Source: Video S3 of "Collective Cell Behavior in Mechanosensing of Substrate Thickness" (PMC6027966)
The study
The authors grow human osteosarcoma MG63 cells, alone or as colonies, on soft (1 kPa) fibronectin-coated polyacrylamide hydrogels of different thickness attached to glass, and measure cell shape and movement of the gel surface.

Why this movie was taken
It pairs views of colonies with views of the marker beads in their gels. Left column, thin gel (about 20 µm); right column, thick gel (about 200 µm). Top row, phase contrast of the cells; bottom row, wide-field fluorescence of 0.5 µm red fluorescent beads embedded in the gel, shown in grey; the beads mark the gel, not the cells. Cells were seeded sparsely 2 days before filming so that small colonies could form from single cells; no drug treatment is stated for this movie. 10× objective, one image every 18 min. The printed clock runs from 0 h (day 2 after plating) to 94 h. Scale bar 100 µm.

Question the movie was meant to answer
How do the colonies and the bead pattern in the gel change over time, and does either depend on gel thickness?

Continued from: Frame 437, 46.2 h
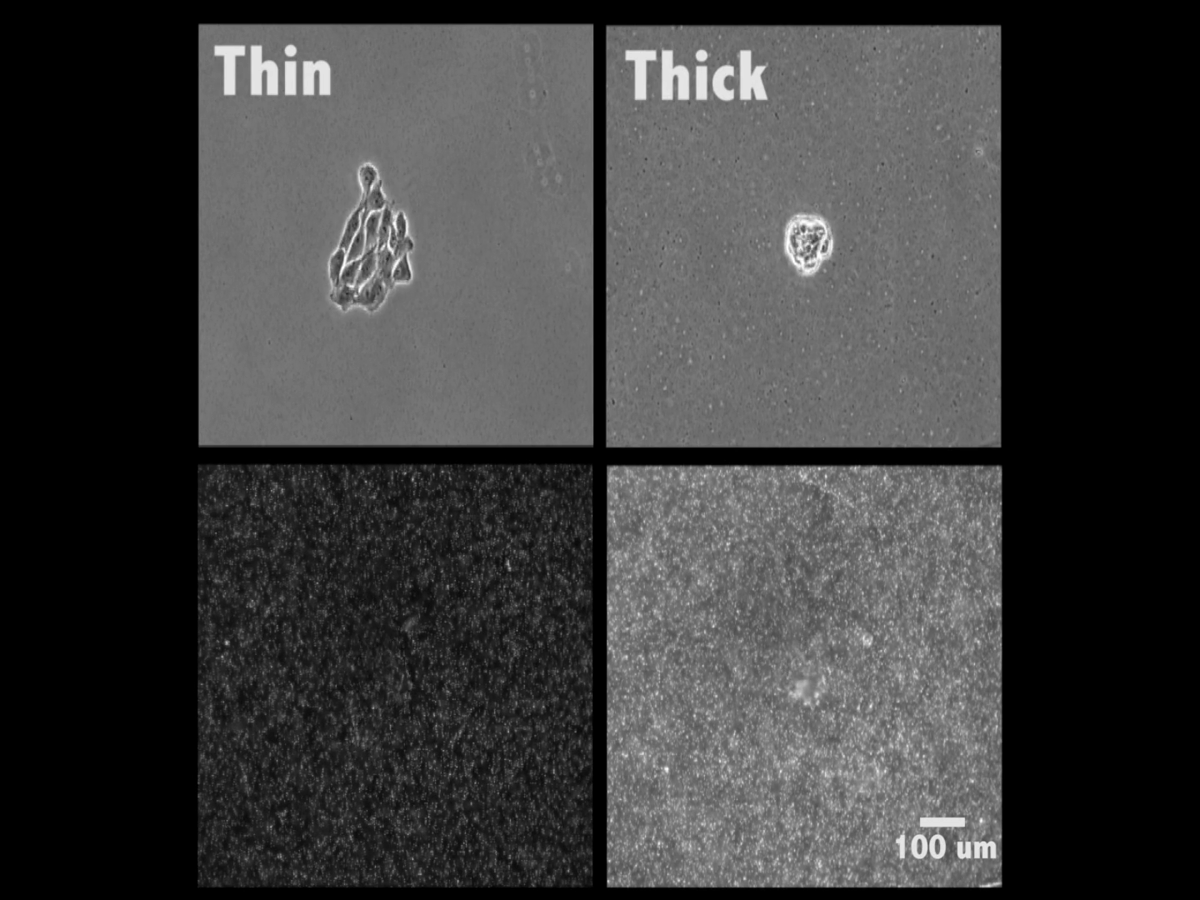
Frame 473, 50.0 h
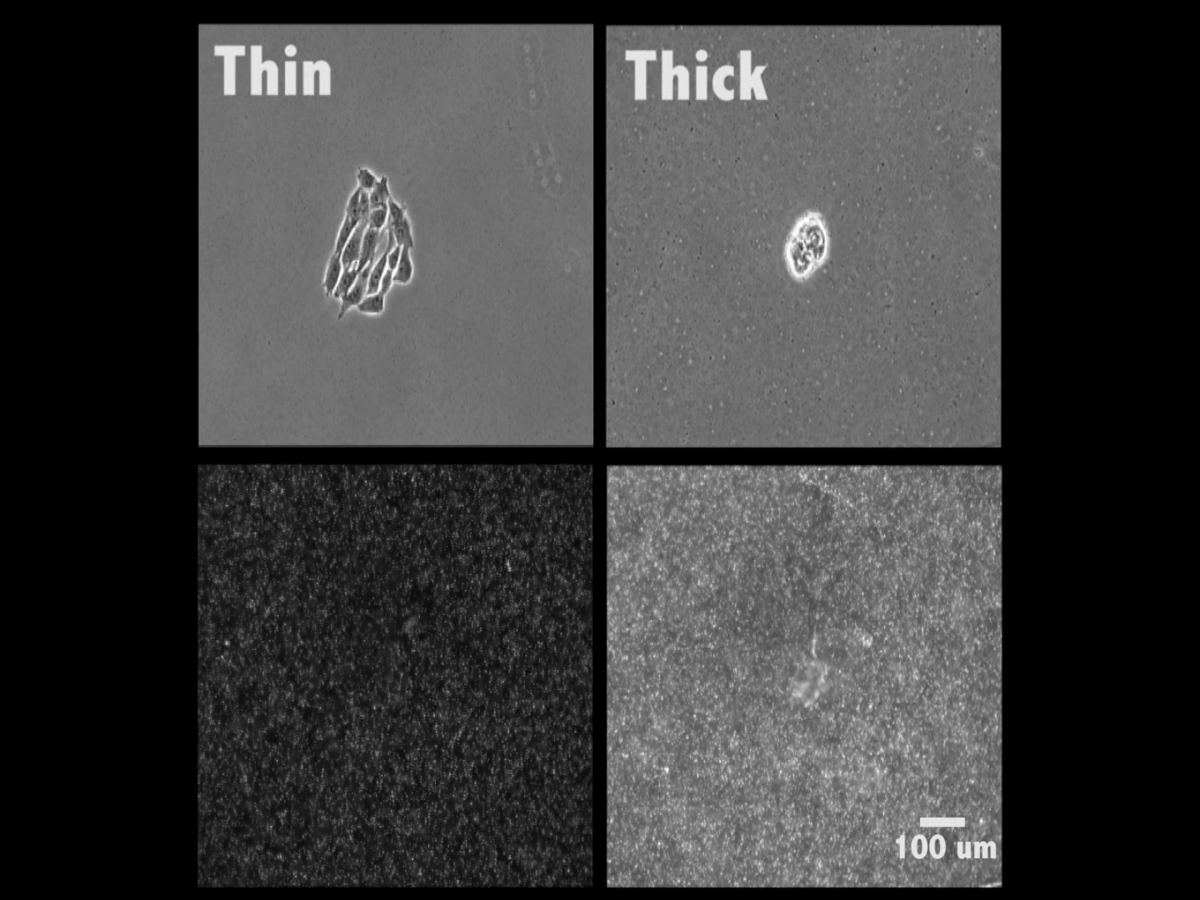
The colony on the thin gel consolidates its latest outreach: the lead cell loses its narrow neck as neighbours move up beside it. Its head briefly becomes compact and bright around 47 h, then tapers, and by about 49 h two pointed cells share a blunt front. Followers lie nearly parallel along the colony's axis, with clefts between them, and a short spike appears at the opposite end by 50 h. Opposed pulling at both ends, passed through cell–cell contacts, probably aligns them. Length stays near 240 µm, so this is filling in rather than migration.

The thick-gel cells go from round to a slim lozenge by 48 h, then a broader oval, still bright-rimmed and cohesive.

Beside them, a thin bead streak appears around 48.7 h and lasts to 50 h, reaching about 40 µm beyond the cells with no matching protrusion. This strengthens the case for local gel creasing under cell traction. Beads out to 50 µm from the thick-gel edge lie 4–4.5 µm inward, while those at the thin-gel edge stay near 1 µm. Faint thin-gel streaks under the colony fade, perhaps as strain relaxes.

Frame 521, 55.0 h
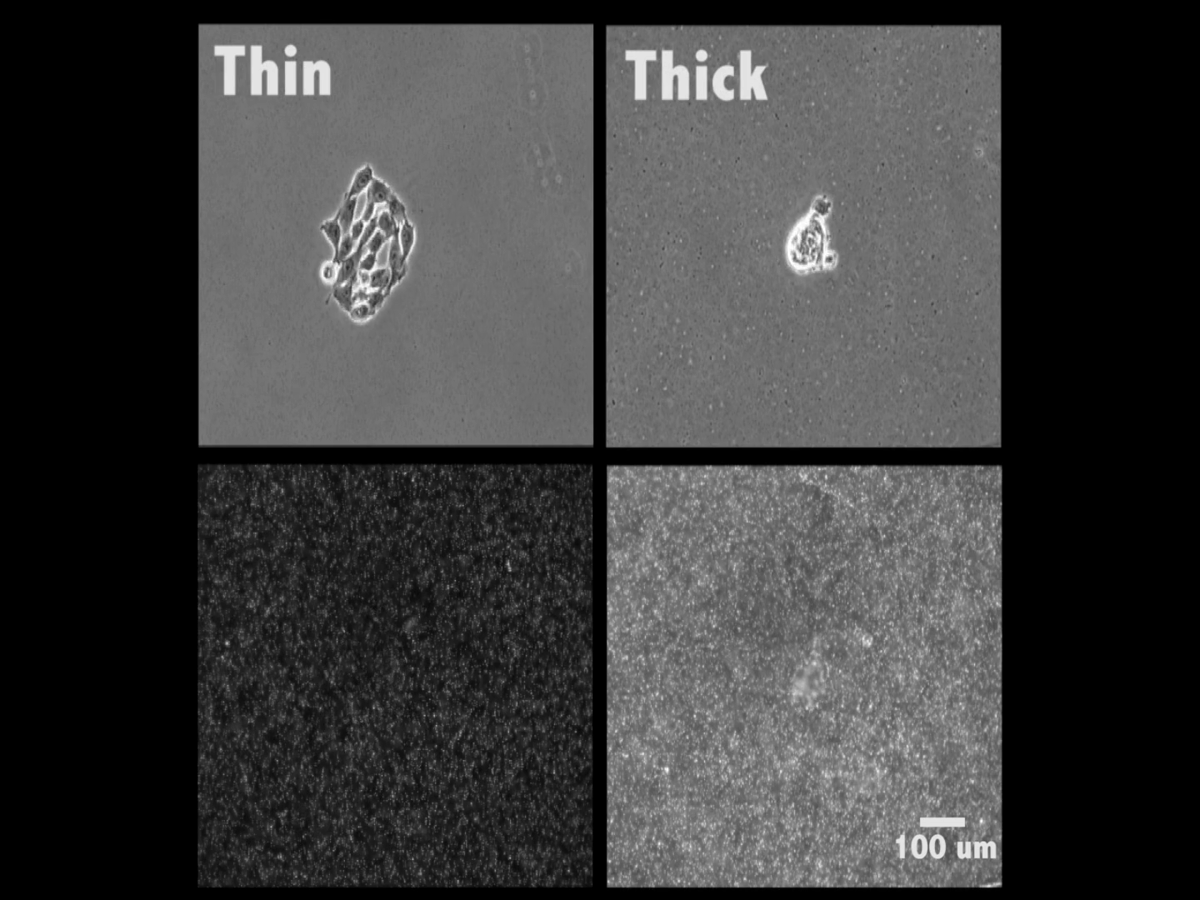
A cell on the thick gel pushes out of its cluster, the first lasting outreach there since the earlier slender process withdrew. The cluster stays oval at first, then bulges at one end by about 52 h. By 55 h a small, dark cell body sits at the end of a neck, while a second, rounder body protrudes near the other end. Cohesion still holds the group, now about 130 µm long. The bead streak reported at 50 h fades from about 52.5 h, yet it lay roughly where this cell later emerged. A process too thin to resolve may have gripped and strained the gel first, but one coincidence cannot prove that.

The thin-gel colony widens slightly and its parallel followers shorten into a looser, polygonal network with internal gaps, while length stays near 250 µm. Tension is probably now shared in several directions. A flank cell spreads into a point, and below it another rounds up over about 2 h into a bright ball, either mitotic or detaching.

Beads near the thick-gel edge remain about 4 µm inward, so the outreach does not release the gel. At the thin-gel edge the shift is about 1.5 µm, and the hazy mark there holds still.

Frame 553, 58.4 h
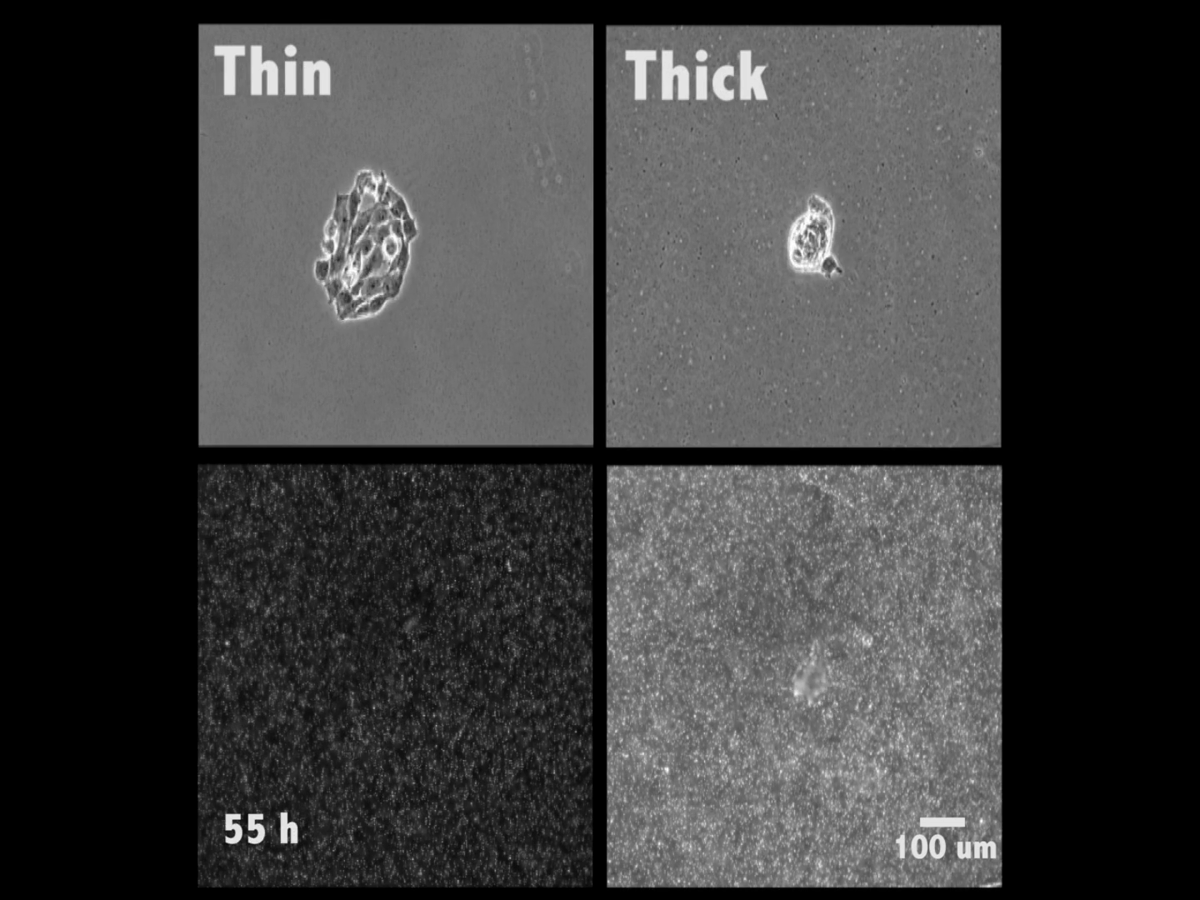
Several thin-gel cells divide in turn while their neighbours close the gaps in the colony. A flank cell rounds up around 56 h and splits within about half an hour. A round cell at the blunt end is replaced by two adjoining cells between 56.3 and 57.6 h, and a ball on the other flank becomes two stacked cells by 57.8 h. Further bright, round cells appear inside the colony late on. The flank ball reported at 55 h dims within about an hour, and a darker cell occupies its place. This cluster of mitoses suits a clone whose cells are still partly in step. Length holds near 250 µm while the pointed end blunts and the colony broadens slightly, so new cells fill it in rather than carry it outward.

The necked thick-gel cell is drawn back into a broad taper late in the interval, so its outreach was not lasting. The opposite side body instead moves outward as a dark, pointed cell, probably gripping the gel.

The thick-gel patch sharpens into a peaked shape as its cells rearrange, and beads around it are drawn in farther, to about 5 µm within 50 µm of the edge. At the thin-gel edge the shift stays near 1.5 µm. The printed clock reads 55 h.

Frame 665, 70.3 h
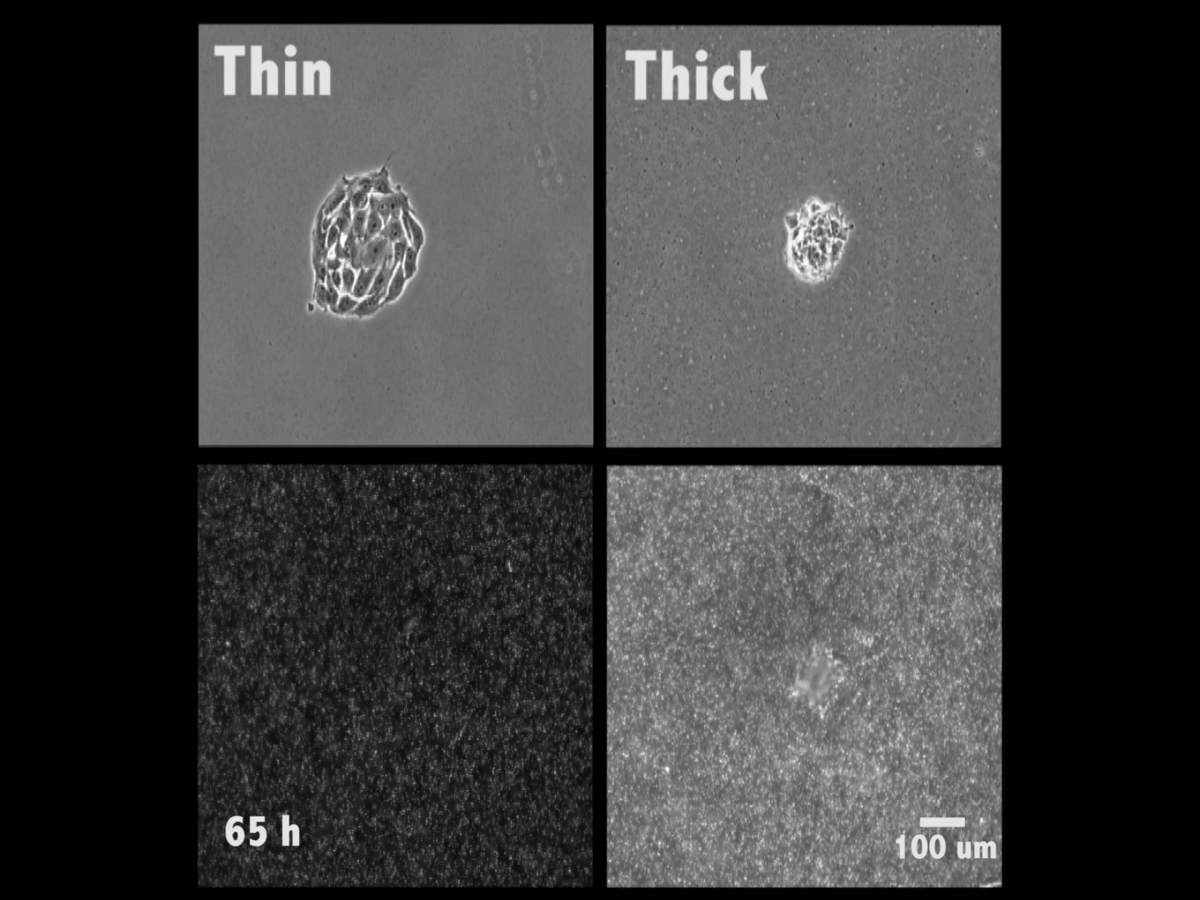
A thin-gel edge cell reaches out and leaves part of itself behind. From about 60 h a fine process grows from one corner to roughly 90 µm by 62 h; its tip then stays put while its stalk thins. By about 64 h the link to the colony is lost, and the remnant rounds into a small dark body. It sits on the gel for hours until the margin reaches it again near 70 h. The tip adhesions probably held better than the stalk. Meanwhile the colony consolidates into a broad, cohesive sheet, almost round at about 250 µm across. Rounded cells give way to more than twenty flatter outlines, and a fine process extends at the opposite end late on.

The thick-gel cells have drawn in their dark, pointed neighbour by 65.2 h, so that outreach was not lasting. They remain a bright-rimmed, knobbly cluster, with more outlines than before.

Beside this cluster, a bead streak extends beyond the cells through about 68 h, then fades, and the patch beneath becomes star-shaped, with short radial spikes. Surrounding beads point to inward traction: they lie over 5 µm inward within 50 µm of the edge and about 1 µm inward as far as 100–150 µm. At the thin-gel edge the shift is below 2 µm and is lost by 100 µm. The printed clock reads 65 h.

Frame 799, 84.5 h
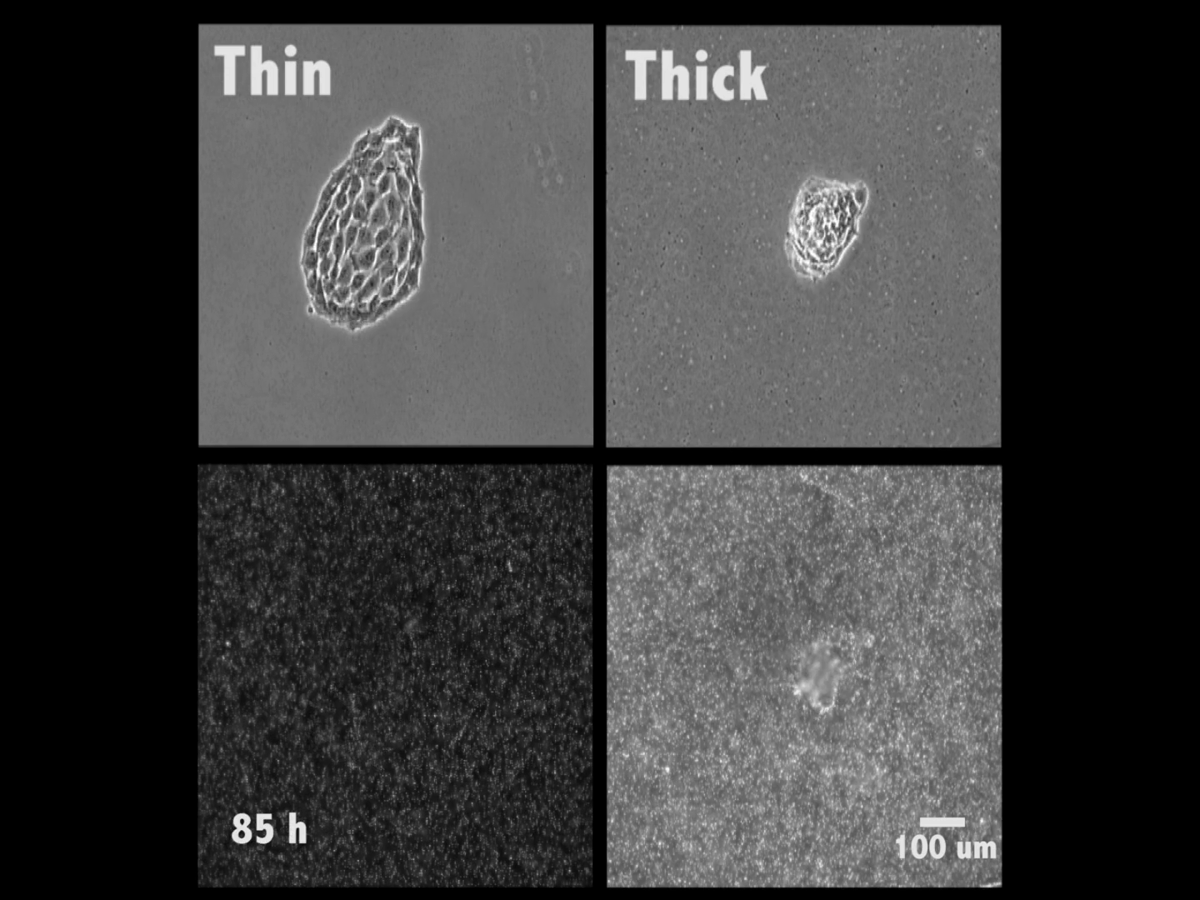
The thin-gel colony advances mainly from the end that had carried the fine process. That process thickens around 73 h as a cell body moves out along it, and gaps open in the sheet behind, as if the front is stretching its followers. Between about 76.5 and 78 h several cells around this end round up into bright balls and are replaced by rows of small cells, a burst of divisions that closes the gaps. The colony reaches about 330 µm long by 84.5 h, most of the gain coming before 79.4 h, with width near 270 µm and about forty outlines. Edge grip, follower movement and proliferation therefore act together.

The thick-gel cluster enlarges modestly, to about 190 by 165 µm, but stays crowded and bright-rimmed. A rounded lobe becomes an angular corner with flatter margins, so some edge spreading has begun.

Beneath it, the star becomes a broader hazy area whose beads can no longer be followed. Outside it, beads lie about 6–7 µm inward to 50 µm, and over 1 µm at 100–150 µm. At the thin-gel edge the shift stays near 1 µm. The contrast is strong, but unequal starting sizes still confound the difference in spreading. The printed clock jumps from 70 to 80 h here without a break in cell motion.

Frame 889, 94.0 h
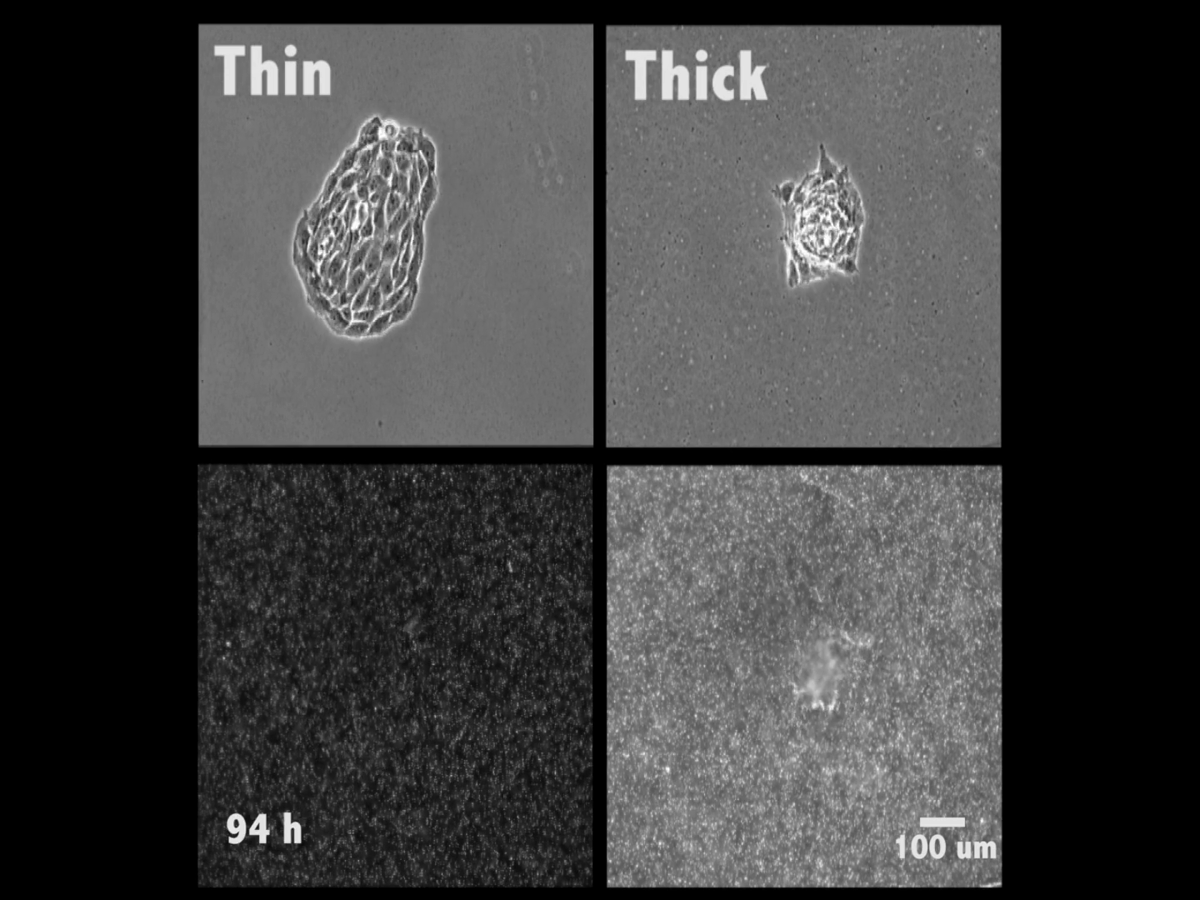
Cells on the thick gel finally reach out in several directions, but their colony core stays piled up. The angular corner seen at 84.5 h has rounded off by 88.9 h, so that spreading was not lasting. From about 91.5 h, pointed cells emerge around the margin, and by 94 h one tapered process projects about 50 µm beyond the crowded, bright-rimmed centre. Edge integrins are probably gripping while cohesion holds the interior together.

The gel around them is contracted toward the colony from nearly all sides: beads lie 7–8 µm inward within 50 µm of the edge, about 4 µm at 50–100 µm and 1.5 µm at 100–150 µm. The patch beneath shows short bright tufts near one margin, consistent with creasing by this traction. Its side arm persists after the corner withdrew, so part of it may be residual crease or gel feature.

The thin-gel sheet broadens to about 300 µm and approaches 360 µm in length, with its tapered end blunted. Late bright, rounded cells are probably mitotic. Beads at its edge lie about 1.5 µm inward, fading within 100 µm. The larger, flatter colony thus deforms its gel less far, as glass close beneath the gel would predict, but one pair with unequal starting sizes cannot prove that thickness caused the spreading.

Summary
MG63 cells pull on fibronectin through integrins and actomyosin, while cell–cell adhesion holds each colony together; its form reflects the balance between grip on the gel and cohesion plus cortical tension. Times are labelled hours; each new printed clock reading lags them by up to about 2.5 h, then the clock jumps from 70 to 80 h with no break in motion. Lengths allow for a roughly 1.4-fold stretch along one axis. Until about 32 h both groups were compact. The thin-gel colony cycled between piling and flattening and grew from five or six to about twelve outlines, partly by visible division (3 and 31 h). From about 33.5 h its edge cells extended processes, neighbours filled in behind, and by 50 h followers lay parallel in a colony about 240 µm long. Bursts of division (56–58 and 77 h) and spreading then made a flat sheet of about 360 by 300 µm at 94 h. The thick-gel group enlarged but stayed piled and bright-rimmed, withdrawing its early protrusions (33, 55, 65 h); several pointed edge cells emerged only after about 91 h. Its gel was drawn inward from about 7 h onward.

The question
Both colony and beads change, and they differ between gels. The thin-gel colony ended flatter and much larger. Beads around the thick-gel colony moved inward progressively: about 1 µm within 50 µm of the edge at 9.5 h, 4 µm at 50 h and 8 µm at 94 h, with 1.5 µm still seen 100–150 µm away. Around the larger thin-gel colony the edge shift never passed about 2 µm and vanished within about 100 µm. The thin-gel hazy mark is present away from the cells at 0 h, so it is a gel feature. This fits glass restraining a thin gel, and larger gel displacements on thick gels are reported for bone marrow stromal cells [PMC11444768]. A second thick-gel colony, in a companion movie, also stayed compact to 94 h. However, this movie has one colony per gel, starting sizes differ, and displacement alone does not give force.

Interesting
1. Spreading on thin gel began only at about twelve outlines and 130–140 µm length. This may be a colony-size threshold for feeling the glass. The timing is clear, the cause a guess, since time or secreted matrix could also explain it. Test with patterned colonies of set sizes, with and without cadherin knockdown.

2. Beads beneath the thick-gel colony become a haze that cannot be followed, while most beneath the thin-gel colony can. Inward traction is clear outside the colony; beneath it, the surface was probably also creased or pulled out of focus. The authors' text for a companion movie describes depressions under colonies on thick gels. Bead uptake or scattering by piled cells may contribute. Test with confocal stacks before and after blebbistatin or trypsin, and with bead-free gels.

3. The thick-gel colony advanced mainly on two adjacent sides, by over 100 µm each, while the opposite sides moved about 20–40 µm. Fixed particles rule out drift. The asymmetry is fairly certain, but its cause is unknown: colony polarity, chance, or uneven gel. Test with many colonies, local stiffness maps and nuclear tracking.

